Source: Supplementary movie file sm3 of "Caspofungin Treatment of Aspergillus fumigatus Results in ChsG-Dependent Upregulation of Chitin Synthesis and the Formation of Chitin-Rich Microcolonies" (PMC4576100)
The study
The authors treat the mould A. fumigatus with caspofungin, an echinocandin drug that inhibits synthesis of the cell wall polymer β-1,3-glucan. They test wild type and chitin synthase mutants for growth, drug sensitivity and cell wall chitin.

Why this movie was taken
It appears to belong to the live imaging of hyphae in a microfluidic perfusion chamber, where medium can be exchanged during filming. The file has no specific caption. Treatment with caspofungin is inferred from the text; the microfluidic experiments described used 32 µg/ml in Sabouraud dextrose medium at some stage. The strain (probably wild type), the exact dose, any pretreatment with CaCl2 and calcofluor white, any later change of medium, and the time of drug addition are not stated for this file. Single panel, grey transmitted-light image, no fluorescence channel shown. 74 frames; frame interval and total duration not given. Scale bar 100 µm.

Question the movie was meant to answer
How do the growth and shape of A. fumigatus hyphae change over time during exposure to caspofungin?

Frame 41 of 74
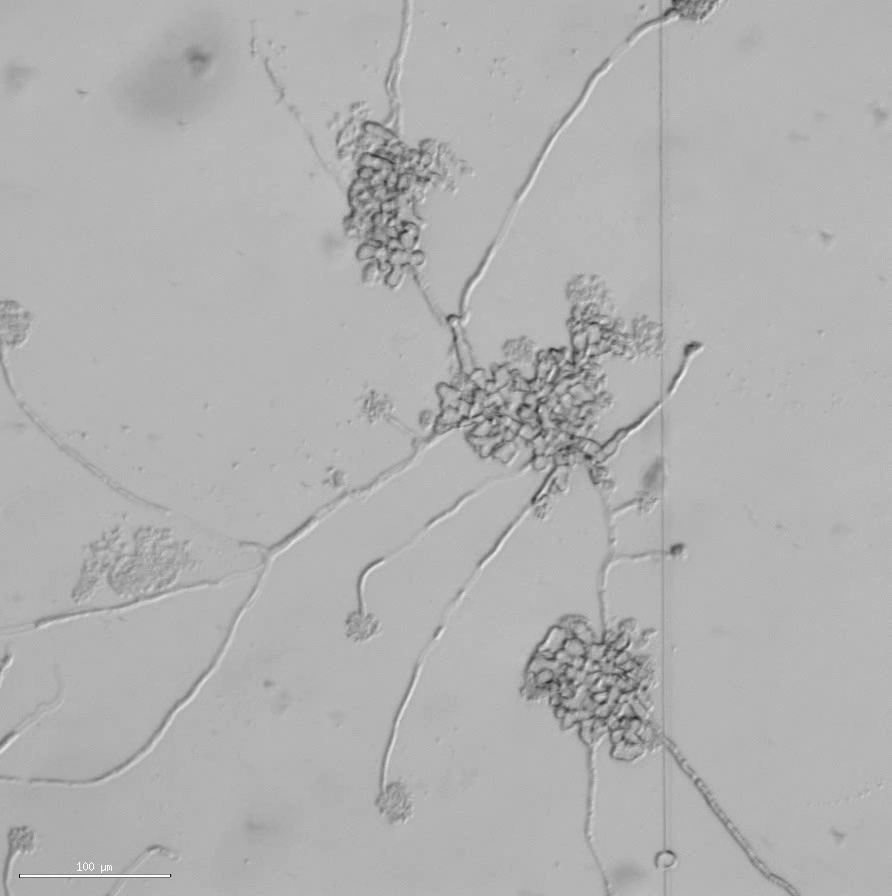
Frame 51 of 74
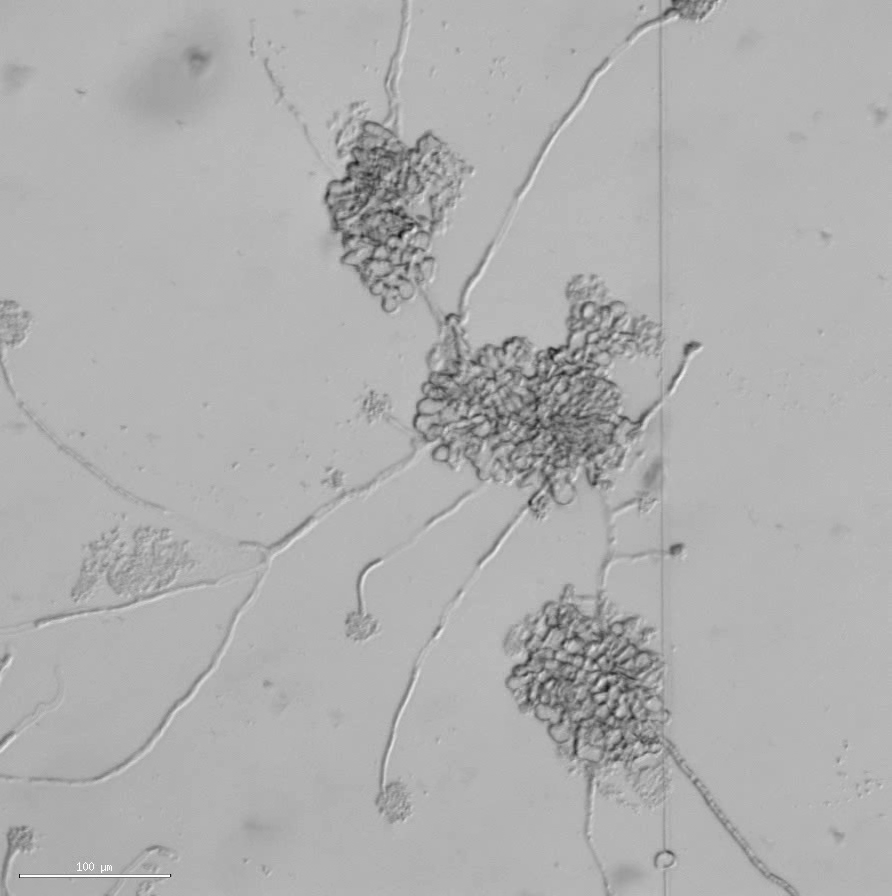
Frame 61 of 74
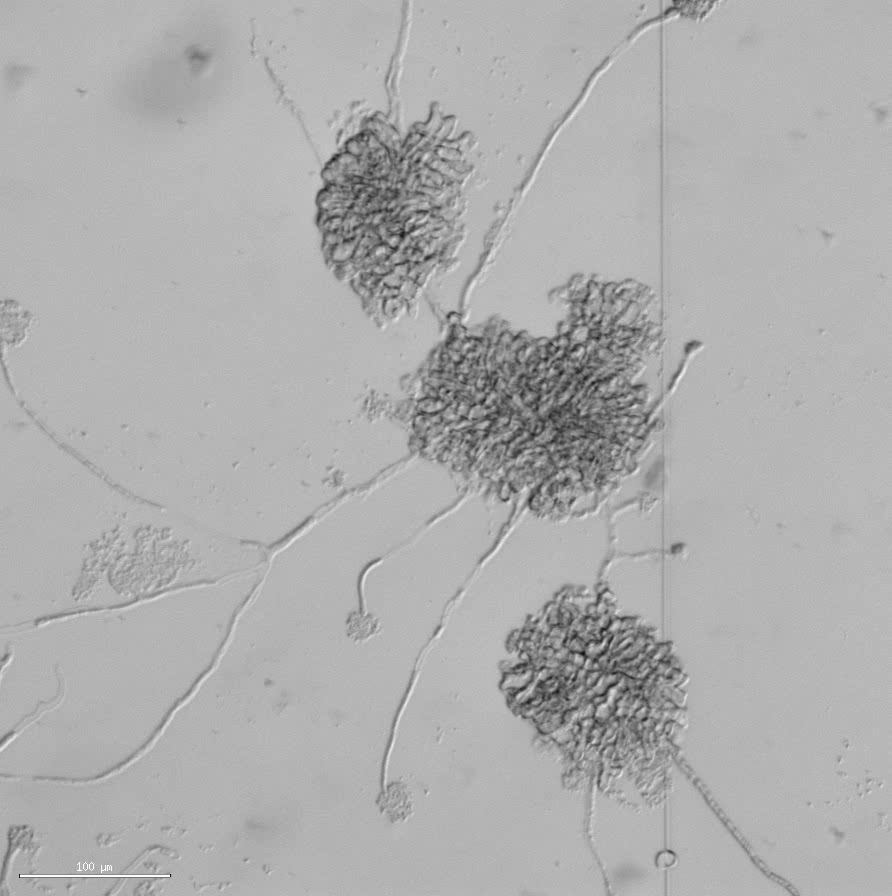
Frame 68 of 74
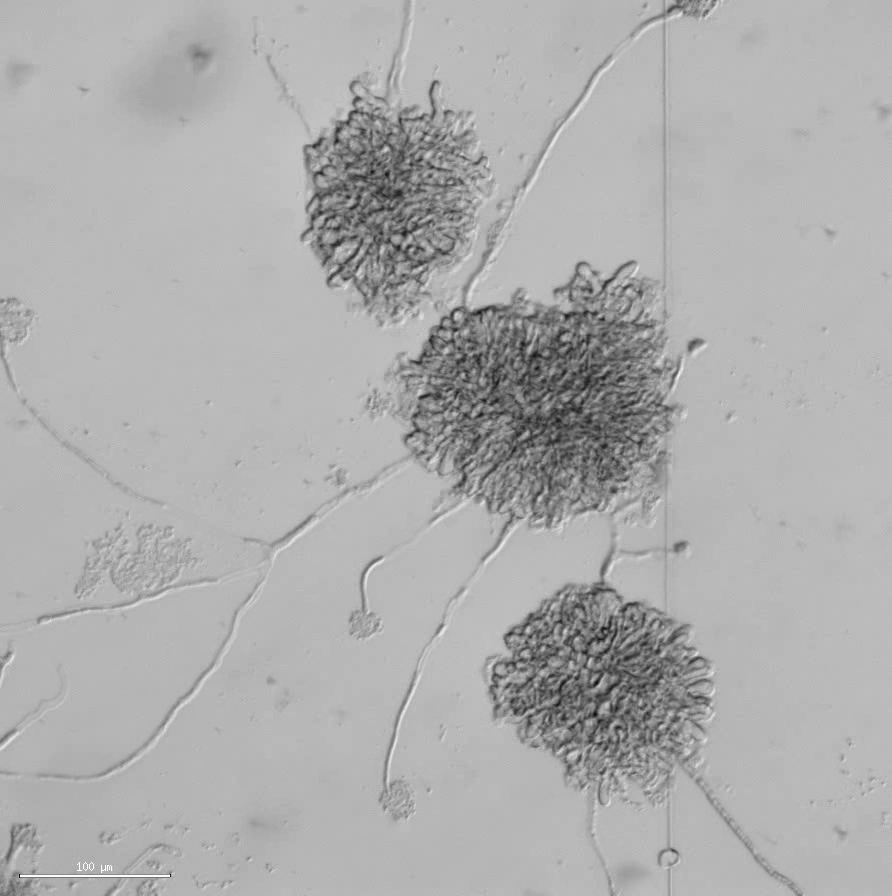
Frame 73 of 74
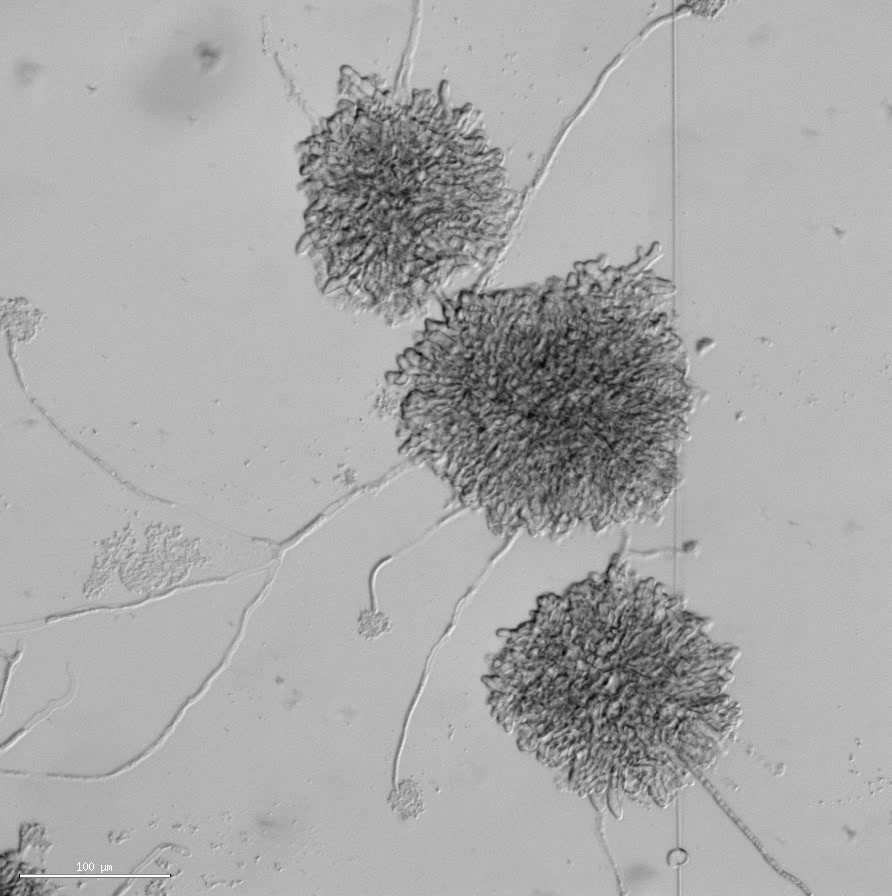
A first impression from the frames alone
A possible second, field-wide shedding of cell contents just before lobes become narrower. Seen: by frames 51-53 pale granular or membranous material appears at several separate margins. It spills below the lower rosette and forms a pale bubble beside the stem. It also forms a halo along the left, lower and right edges of the upper cluster, a fringe on the outer side of the central mass, and a film along the base of the upper right hypha. Few of these are present at frame 48. From about frame 56 lobes become narrower and more outward-directed. Established: cells with weak walls burst when osmotic stress rises, and removing an echinocandin lets glucan synthesis recover. Inference: one shared event, such as an unmarked medium exchange or pressure pulse, could have burst the weakest lobes and also allowed polarity to return. This weakens the earlier reading that adaptation was purely local. A focus change near frame 51 is the main rival, because contrast also sharpens there.

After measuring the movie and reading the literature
A spell of heavy bursting in regrowing mould
In one filmed field, three clumps of mould that had regrown under a cell-wall drug all leaked cell contents unusually often during the same short spell and then kept growing; what set off the spell was not tested.

The tests that would decide the cause cannot be run here: there is no perfusion log, replicate field, caspofungin-only control or mock exchange. The claimed synchronous narrowing of lobes was tested and not found.

Caspofungin blocks glucan synthesis, so growing Aspergillus tips burst. In this movie most tips burst early, and three clumps of wide, hyperbranched hyphae regrow. The first reader saw pale material around all three at frames 51-53 and proposed one shared shedding event.

The material is real. It appears below the lower rosette at frame 49, beside the central stem at 50 and around the central and upper colonies at 52-53, and stays. The wall-stain channel of the same field, sm4, separates unstained spill from walled lobes. Of 68 spill patches in frames 21-72, 25 fall in the six frames 49-54, in all three colonies; per unit of colony edge this is about four times the level elsewhere (permutation p 0.002-0.004). Synchrony between colonies is borderline (p 0.04-0.07), and 26 of the 46 other frames also contain spills. So this is a peak in continuing lysis, not a second event. Focus sharpens slightly at frame 48, then holds steady while the spills appear.

Narrowing is not supported as a shared change: radial alignment rises during the peak in one of three colonies. Two of three colonies slow during the peak, and all three are faster at frames 62-68.

This field is Fig. 3, where caspofungin was followed by caspofungin plus nikkomycin Z, an inhibitor of chitin synthesis, so washout is unlikely. Matching panels by eye puts the switch near frame 45, shortly before the peak. That is inference: it conflicts with a literal continuous 6 h plus 6 h, a jump at frame 37 is another candidate, and no background or stain step marks a switch.

Continuing caspofungin lysis explains the data almost as well. Movie sm1 shows, by eye, a late lysis wave in drug-free medium, so nikkomycin Z is not required, and its caption shows that a water flush was used.

The source paper reports continued growth under both drugs, not this peak. The nearest independent paper opened, PMC12884456, already reports that regrown tips lyse again; osmotic shock is known to increase such lysis. What is left as new is the clustering across three colonies in one field. The perfusion log, then constant caspofungin, added nikkomycin Z and mock exchange scored alike, would decide the cause.

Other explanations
1. Continuing caspofungin lysis that peaks by chance or at a critical colony state, no external trigger: about 45%. For: 43 of 68 patches lie outside the window, 26 of 46 other frames have spills, and sm1 shows a late wave about frames 296-352, long after the drug-free switch. Against: permutation p 0.002-0.004, 3 of 3 colonies. Would need replicate fields under constant caspofungin; not available.
2. Osmotic or pressure shock of an exchange (part of the 45% above): sm1 is captioned 'Refreshing with water for 3' before caspofungin. Against: spread onset, no flush shown in sm3. Would need a log or mock exchange; not available.
3. Washout with glucan recovery, the first reader's idea: about 5%. Against: the caption says caspofungin continued with nikkomycin Z.
4. Focus artefact: about 5%. For: a small sharpening at frame 48. Against: debris sharpness is stable in 49-57, and frame 48 is already sharper but lacks the spills.
5. New lobes counted as spill: unlikely, because patches had to lack wall stain two frames later; stain delay or glare remain possible.

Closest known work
PMC12884456 (opened at passages), nearest independent paper: microfluidic imaging; A. fumigatus tips that resume growth remain susceptible to further caspofungin lysis. Same: repeated lysis after regrowth. Left as new: only the clustering in time across three microcolonies in one field, possibly linked to nikkomycin Z.
PMC4576100 (opened): same experiment; reports first lysis and continued growth under the combination, not the later peak.
PMC3334906 (opened at passages): echinocandin tip lysis in microcolonies, increased by osmotic shock; cites Chiou 2001 on synergy of echinocandin FK463 with nikkomycin Z and time-sequenced ultrastructure (Chiou not opened, so the overlap is unknown).
PMC11069582 (opened at passages): repeated tip lysis and compact hyperbranched microcolonies under echinocandins.
PMC13321839 (search summary only): chitin synthesis and tip lysis by FksA-targeting drugs.

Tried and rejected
Refocus at 51 as the cause: rejected, though a small step at 48 is real. Background or stain step marking a switch at 44-56: none found. Synchronous narrowing by tip radius, thin-protrusion area and radial alignment: inconsistent between colonies. First spill detector over the whole frame: kept only as positive control because areas outside the colonies contributed (frame 58). Caspofungin washout: contradicted by the Fig. 3 caption. Not run: the spill measure on sm1, and pixel matching of Fig. 3 panels to frames.

